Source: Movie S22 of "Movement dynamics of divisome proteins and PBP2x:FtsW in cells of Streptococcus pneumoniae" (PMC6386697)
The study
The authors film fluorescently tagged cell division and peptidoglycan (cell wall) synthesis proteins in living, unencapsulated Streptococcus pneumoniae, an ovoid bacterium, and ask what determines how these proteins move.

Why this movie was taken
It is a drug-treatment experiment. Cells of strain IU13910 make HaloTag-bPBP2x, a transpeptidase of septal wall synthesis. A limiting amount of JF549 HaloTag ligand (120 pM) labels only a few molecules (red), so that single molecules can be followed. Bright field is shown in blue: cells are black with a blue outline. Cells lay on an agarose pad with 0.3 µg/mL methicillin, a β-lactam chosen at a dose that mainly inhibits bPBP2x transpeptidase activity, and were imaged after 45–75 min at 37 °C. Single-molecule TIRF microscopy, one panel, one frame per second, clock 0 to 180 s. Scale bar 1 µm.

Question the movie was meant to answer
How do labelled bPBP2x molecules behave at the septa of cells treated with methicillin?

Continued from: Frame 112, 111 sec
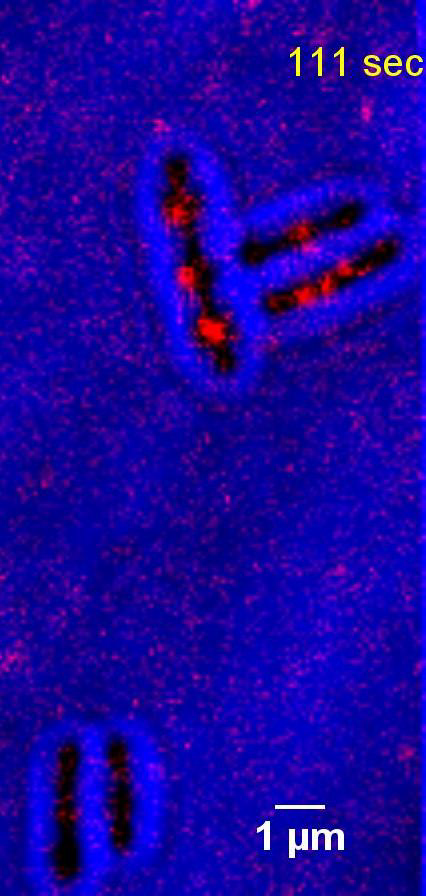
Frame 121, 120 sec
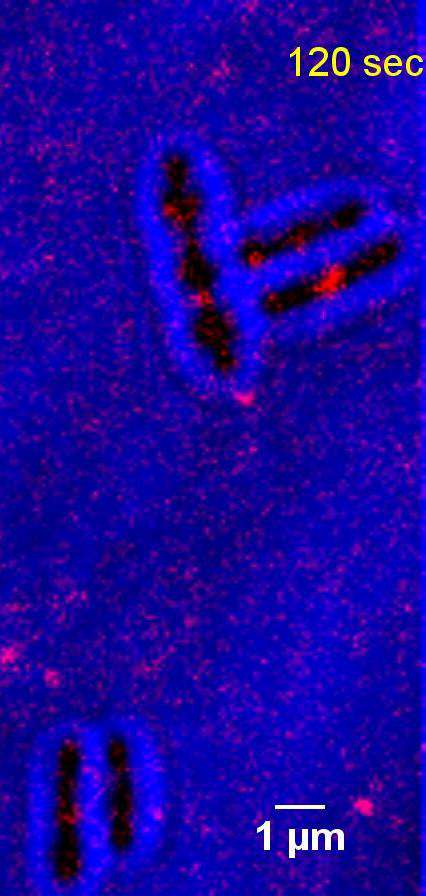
BPBP2x is held for several seconds at probable division sites in the lower and middle chain and then lost, so neither focus proves to be a lasting stall. The lower-chain molecule stays near its site to 114 s but leaves only diffuse signal by 116 s. In the middle of the chain, bPBP2x dims at 112 s, then is bright at much the same site from 113 to 118 s, jittering by about 0.2 µm without steady travel. By 119 s it is gone, and at 120 s weak signal lies about 0.5 µm away near the lower constriction: release and diffusion, or bleaching plus another molecule. Untreated travel over these 11 s would be only about 0.22 µm, close to that jitter, so stalling and slow movement remain inseparable. In the upper chain, the fainter focus that appeared at 110 s stays within about 0.1 µm to 118 s, another possible hold.

In the pair cell nearer the chain's lower end, the flanking patches fade by 115 s while the midcell focus keeps its site, where bPBP2x has now been found since 88 s. A brighter, broader signal about 0.2 µm along the cell at 120 s probably adds a passing molecule. Its partner shows weak, recurring midcell signal, then bPBP2x at the chain-facing pole at 120 s. The left lower cell's focus toward one pole at 116 s lasts about a second, again typical of the mobile pool.

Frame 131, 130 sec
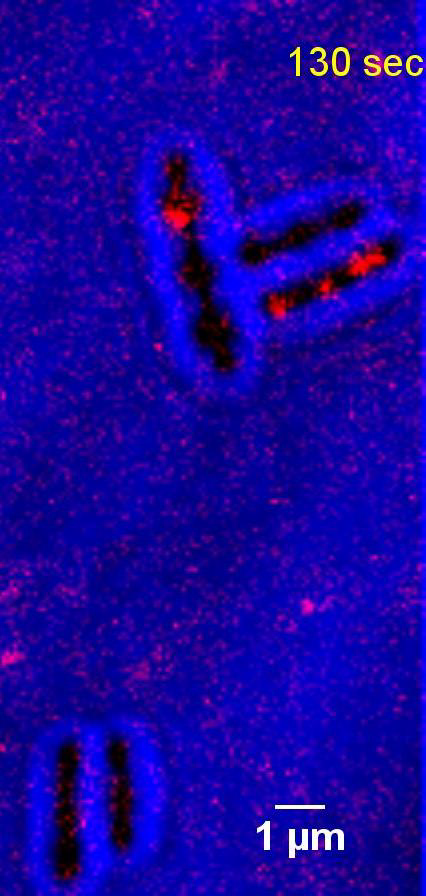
Under methicillin, bPBP2x is held at two fixed sites while other molecules keep moving. In the pair cell nearer the chain's lower end, the midcell focus stays within about 0.1 µm from 122 to 130 s, although its brightness varies. bPBP2x has been found near this place in almost every second since 88 s, when untreated travel would be more than 0.8 µm, so a stalled synthesis complex is now the best explanation, though successive molecules at one site remain possible. Other signal appears and disappears on either side, and by 130 s brighter patches flank midcell, about 2 µm apart, so this cell probably holds at least three labelled molecules. The outer ones fit membrane diffusion.

In the upper chain, bPBP2x brightens into a strong focus near the constriction by 125 s and remains there to 130 s, close to where the fainter focus appeared at 110 s. It could be a second molecule captured at the same site; untreated travel over these 5 s would be only 0.1 µm, so this hold alone proves nothing.

The left lower cell holds bPBP2x about 0.75 µm from midcell at 122–126 s and again at 128 s, the same off-midcell site as at 73–83 s, more evidence for confinement there. The partner cell's polar signal disperses by 122 s.

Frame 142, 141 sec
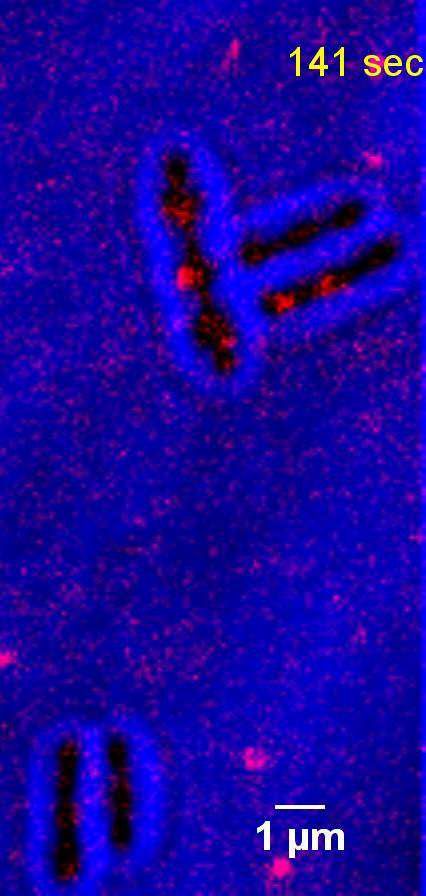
The midcell bPBP2x in the pair cell nearer the chain's lower end is the best candidate for stalling. It has been found near one site since 88 s, and since about 104 s it has moved less than 0.1 µm across the cell, whereas untreated septal speed would give about 0.7 µm from 104 s. Any remaining travel is therefore no more than a few nm/s. Its changing brightness still allows for successive molecules at one site, and foreshortening could hide some movement.

Its companions behave like the mobile pool. The bPBP2x nearer the chain is gone by 132 s and the outer one by 134 s. At 138 s a bright focus appears for a second about 0.9 µm toward the far pole. From 137 s, signal also reappears on the chain-facing side, lying about 0.7 to 0.9 µm from midcell and shifting back and forth along the cell, as membrane diffusion would.

In the upper chain, the bright focus disperses by 132 s, but fainter bPBP2x keeps recurring at that site and brightens at 135 s, so a dim molecule may have stayed while a brighter one left or bleached. In mid-chain, weak bPBP2x signal at 139 s becomes a bright focus by 140–141 s, too recent to call bound. The left lower cell again holds bPBP2x near its off-midcell site from 132 to 136 s, supporting recurrent confinement there.

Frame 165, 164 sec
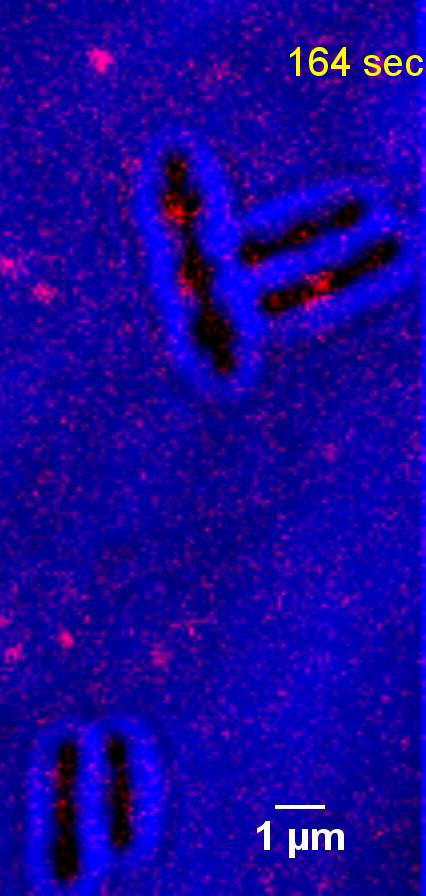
The midcell bPBP2x in the pair cell nearer the chain's lower end now gives the movie's strongest evidence for stalling. Since 104 s it has been found within about 0.2 µm of one site, and mostly within 0.1 µm, whereas untreated septal speed would give about 1.2 µm of travel, too much for foreshortening to hide easily. What net movement remains across the cell is about 2 nm/s. Blocked crosslinking has probably halted its synthesis complex, although the broadening at 160 s leaves room for visiting or successive molecules.

Its companions remain mobile: bPBP2x lies about 1 µm toward the chain at 148–149 s and is gone by 152 s, then a focus appears about as far on the other side at 154–158 s and is gone by 159 s.

In the upper chain, fainter bPBP2x stays near its 110 s site, where untreated travel would by now be about 1.1 µm; it is brighter at 145 s and strongly so from 153 to 157 s, probably as other molecules join. The mid-chain focus is gone by 144 s, so stable binding there is unsupported. In the left lower cell, bPBP2x returns to midcell from 148 to 154 s, within about 0.1 µm except for a brief broadening, then is lost, while off-midcell signal recurs until about 159 s: another hold too short to separate stalling from slow movement.

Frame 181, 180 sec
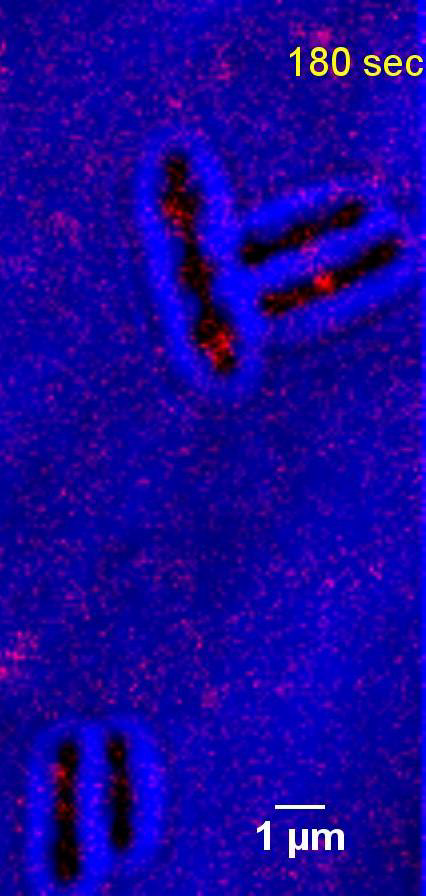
Midcell bPBP2x in the pair cell nearer the chain's lower end stays near one site to the end, strengthening the case for stalling. Untreated septal speed would give about 1.5 µm of travel since 104 s; it has drifted only about 0.1 µm across the cell. At 174–176 s it brightens, and from 177 to 179 s a second focus moves off along the cell at about 0.4 µm/s while the first remains, as if a diffusing molecule had paused there and left. Signal about 1.1 µm away at 169 s likewise shows another labelled molecule.

In the lower chain, bPBP2x stays within about 0.2 µm from 167 to 176 s, jittering far more than the molecule that held this region until 61 s, then lies about 0.4 µm toward the pole by 177 s, a jump too fast for wall synthesis that suggests loose confinement and release. In the upper chain, the fainter focus keeps its site to the end. In the partner cell, bPBP2x shifts about 0.3 µm lengthwise between 169 and 172 s and is about half a micron back by 176 s, as diffusion predicts.

Overall, methicillin-treated cells retain some bPBP2x at nearly stationary sites for a minute or more, amid a mobile pool, with at most very slow circumferential travel. This fits movement driven by wall synthesis, though this movie contains no untreated comparison.

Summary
Pneumococcal bPBP2x crosslinks septal peptidoglycan from glycan strands made by its partner FtsW. In untreated cells, wall synthesis carries the pair around midcell at roughly 20 nm/s [PMC12214887]. Here methicillin, which acylates bPBP2x's active site, had acted for 45–75 min before imaging.

Sparsely labelled bPBP2x showed two behaviours. Some held their place: at midcell in the elongated pair cell nearer the chain's lower end at 0–33 s, in the lower chain until 61 s, at midcell of the left lower cell at 15–35 s and 73–108 s, in the upper chain from 110 s, and again in that pair cell from 88 s to the end. These holds ended abruptly or outlasted the movie; none became a sweep across the cell. Other molecules shifted 0.4–1 µm within a second or two, reversed and vanished (e.g. 40–42 s, 79–85 s), probably diffusing in the membrane. Looser or shorter holds in the chain at 107–118 s and 167–176 s suggest capture and release, though blinking and bleaching could mimic both. Cell outlines barely changed.

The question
The movie answers it largely. Some bPBP2x molecules at probable division sites stay put for about 20–80 s, amid a diffusing pool. Untreated speed would have given about 0.7 µm (pair cell, 0–33 s), 1.2 µm (lower chain, 0–61 s) and 1.5 µm (pair cell, 104–180 s); the measured net movement along or across the cell was 0.1 µm or less, about 2 nm/s at most. One shift of about 0.15 µm across the pair cell at 97–106 s could be residual travel or a second molecule. In a companion single-molecule movie of this study, apparently without drug, molecules glide steadily at 9–13 nm/s as projected, some 0.3–0.6 µm. Later work likewise found PBP2x motion virtually halted by methicillin in growing cells [PMC12214887].

This movie alone cannot prove the drug effect: few molecules are labelled, side-on rings foreshorten motion, and successive molecules could occupy one site. At least two molecules probably shared the pair-cell site until about 22 s. Holds of only a few seconds cannot separate stalled from slow enzyme.

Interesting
1. bPBP2x occupied essentially the same midcell position along one pair cell at 0–33 s and 88–180 s, and the left lower cell's midcell was also reoccupied. The division site may remain a fixed docking platform although synthesis is impaired. Reoccupation is fairly certain, its cause is not. Co-imaging with FtsZ or FtsW, using sparse labelling and measured bleaching rates, would test this.

2. In the left lower cell, bPBP2x was held about 0.75 µm from midcell at 73–83 s and returned there at 122–136 s; the elongated pair cell held one about 1 µm from midcell at 0–10 s. These places lie roughly where daughter equators would form, so they could be future division sites, leftover wall machinery or merely curved membrane. Confidence is high for the holding, low for the cause. Co-imaging FtsZ, and mapping dwell times with and without drug and with an inactive bPBP2x, would help.

3. The paired cells are long and weakly constricted, while the chain keeps its constrictions. Cells may respond differently depending on division stage when methicillin arrived. This is speculative, since the start was not filmed; time-lapse from drug addition with a fluorescent D-amino acid pulse would test it.

